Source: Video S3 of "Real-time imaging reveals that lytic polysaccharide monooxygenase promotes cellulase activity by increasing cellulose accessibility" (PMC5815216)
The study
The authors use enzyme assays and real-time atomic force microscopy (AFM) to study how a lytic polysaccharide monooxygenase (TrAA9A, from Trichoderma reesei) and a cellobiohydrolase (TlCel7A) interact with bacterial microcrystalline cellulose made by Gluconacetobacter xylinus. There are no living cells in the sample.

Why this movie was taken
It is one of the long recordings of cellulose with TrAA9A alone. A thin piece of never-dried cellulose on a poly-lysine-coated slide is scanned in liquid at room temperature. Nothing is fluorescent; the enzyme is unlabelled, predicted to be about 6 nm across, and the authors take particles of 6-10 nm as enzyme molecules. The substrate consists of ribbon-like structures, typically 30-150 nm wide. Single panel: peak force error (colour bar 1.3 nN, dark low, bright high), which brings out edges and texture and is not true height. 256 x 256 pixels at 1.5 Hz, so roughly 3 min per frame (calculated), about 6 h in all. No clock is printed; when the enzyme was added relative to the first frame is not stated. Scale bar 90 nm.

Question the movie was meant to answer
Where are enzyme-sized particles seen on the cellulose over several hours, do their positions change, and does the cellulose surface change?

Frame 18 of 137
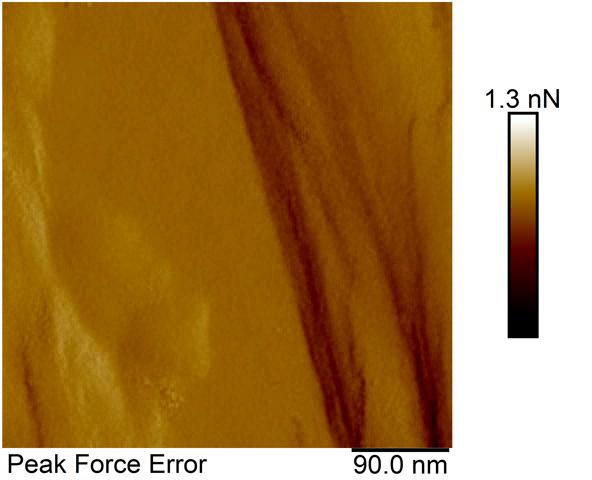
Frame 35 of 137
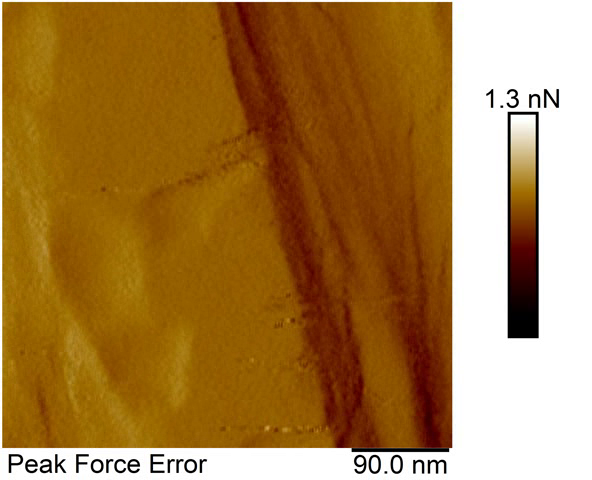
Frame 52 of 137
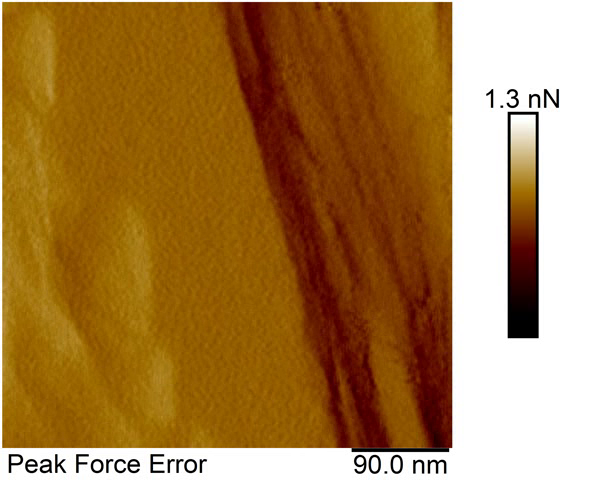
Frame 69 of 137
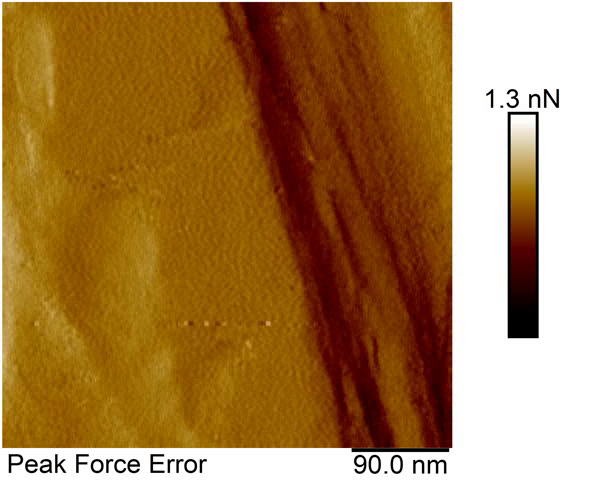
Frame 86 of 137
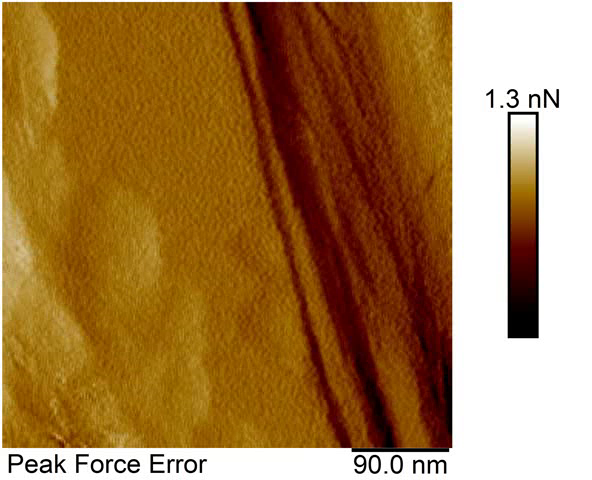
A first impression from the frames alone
Soft mounds repeatedly leave the bundle margin, travel one way and accumulate on the face. Seen in frames: low mounds tens of nm across pull away from the bundle edge (clearest around 8-14, 35-38 and 75-92), travel away from the bundle and come to rest against older swellings, and the pile grows. The bundle edge does not make the same journey, so drift alone fails. Established: AA9 enzymes oxidise chains in crystal surfaces, and a predicted 6 nm enzyme is far smaller than these bodies. Inference: they may be freed chains, thin fibrils or enzyme-cellulose aggregates, swept by the tip or relaxing down a surface gradient. A one-way, repeated export that ends in capture is not covered by the background.

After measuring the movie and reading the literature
Soft lumps leave a cellulose bundle, pile up
In one cellulose field, soft lumps about 50-60 nm across leave the edge of a bundle, cross a smooth gap and pile up on the far side; the paper already reports this as groups of enzyme molecules, but the lumps are about ten times wider than one enzyme and the scan pattern suggests, without proving, that the microscope tip helps to move them.

What cannot be tested comes first: there is no enzyme-free movie, no changed scan angle and no unscanned pause. This report covers one field.

Bacterial cellulose ribbons border a smooth corridor. The first reader saw soft mounds leave the bundle, cross and pile up. That is seen. Two mounds were followed. One travels 88 nm in frames 9-15, then stops, while the bundle shifts by a few pixels only. The other swells from the margin at the end of Video S4 and is free in frame 1 here; S4 is the same field (correlation 0.93), so it extends the story without repeating it. Further events to about frame 92 are partial. No return was seen, but none was searched for systematically. Pile growth is visible; its measured size is confounded by rising contrast.

What moves the mounds is not settled. A body moving while it is scanned looks skewed, and the skew flips when the slow scan reverses. In frames 30-92 the tilt index is positive in 23 of 31 odd and 7 of 32 even frames, and 16 of 18 odd but 0 of 7 even streaks lean down-left. One crossing, frame 61, fits wholly in one scan at about scan-line speed. This suggests pushing by the tip.

Several measurements speak against it or limit it. Fast self-driven motion would skew too. S4 shows no parity effect, and it fades after frame 93. The left-ridge control leans the same way, although the right flank does not. A broad mask gave no effect in frames 1-25. The pushing model predicts slow-axis travel for fine lines, but mound 2 moved horizontally. I therefore put a tip contribution at about 0.65.

The paper already reports the event as TrAA9A groups that move together and accumulate, shown in Fig. 2c, and Fig. 3a marks the place where S4 shows the first mound. The text read discusses neither the tenfold size mismatch with a 6 nm enzyme nor the tip. Fig. S2 would not display. In the nearest independent study, at least 400 molecules of another LPMO stayed still and loosened fibrils were movable by the tip (PMC5638905).

Verdict: observation confirmed and already in the source paper. Whether the bodies are cellulose, enzyme or both, and whether the corridor is cellulose or glass, cannot be told here. What remains is a caution about reading these bodies as migrating enzyme molecules.

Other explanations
1. Groups of TrAA9A migrating by themselves (authors' view), about 0.12. For: reported by the paper; clusters may be large. Against: 50-60 nm bodies; in another study none of at least 400 molecules of a different LPMO moved on cellulose; scan-linked tilt. Untested: no labelled or inactive enzyme.
2. Enzyme loosens cellulose, which moves down a gradient without the tip, about 0.15. For: swelling of 1 mound in S4 86-95; LPMO fibrillation is known. Against: the 1 clean crossing runs at scan-line speed. Untested: no enzyme-free movie.
3. Loose debris or gel unrelated to enzyme, moved by the tip, about 0.3 (a version of the best explanation). For: nothing seen requires enzyme activity. Against: the text says buffer-only ribbons were relatively smooth, with no time-lapse shown.
4. Drift, display or focus artefact, below 0.03 for the motion; the measured pile area is affected by contrast.
5. The corridor is glass and not cellulose: open. It resembles the flat background in the peak force error panels of Fig. S3. If so, this is transport over the support, not over a cellulose face.

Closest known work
Nearest: PMC5815216 (source, opened) reports the same event, read as enzyme groups. What is left as new is only the critique: body size, continuity of S4 and S3, and scan-linked tilt in one field. PMC5638905 (opened by passages): LPMO immobile on nanocrystals (at least 400 molecules); partly detached fibrils movable by the tip in both scan directions. Differs: anchored thin fibrils, no piling mounds. PMC3045926 (opened): raster scanning transports loose rigid particles, direction set by line spacing; it predicts slow-axis motion for fine lines, unlike mound 2. PMC7496922 (opened by passages): HS-AFM tip disrupts streptavidin-biotin; other sample. PMC5223172 (opened by passages): LPMO weakens fibres, nanofibrils released after mechanical dispersion; no live transport. PMC4276861 and PMC9442579: search abstracts only.

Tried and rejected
Drift: rejected. Broad-mask parity test: frames 1-92 p = 0.004, but frames 1-25 p = 0.58 and 55-92 p = 0.06; the stronger result came only with a tighter corridor mask. Sensitivity at four thresholds keeps the sign; corridor 30-92 is weakest at the 99th percentile (18 of 31 against 11 of 32), and the flank at 53-74 reaches a difference of 0.159 there. Static-ridge control not clean. Late frames: no clear parity. Period-2 correlation: lag 1 stayed above lag 2, and the static flank behaved the same; no support for scan alternation. S4 parity: null. Local slope fits mixed; only frame 61 is a clean single band. S4 mound area dropped because of ringing and edge shading. Pile area confounded by contrast. Fig. S2 could not be displayed.

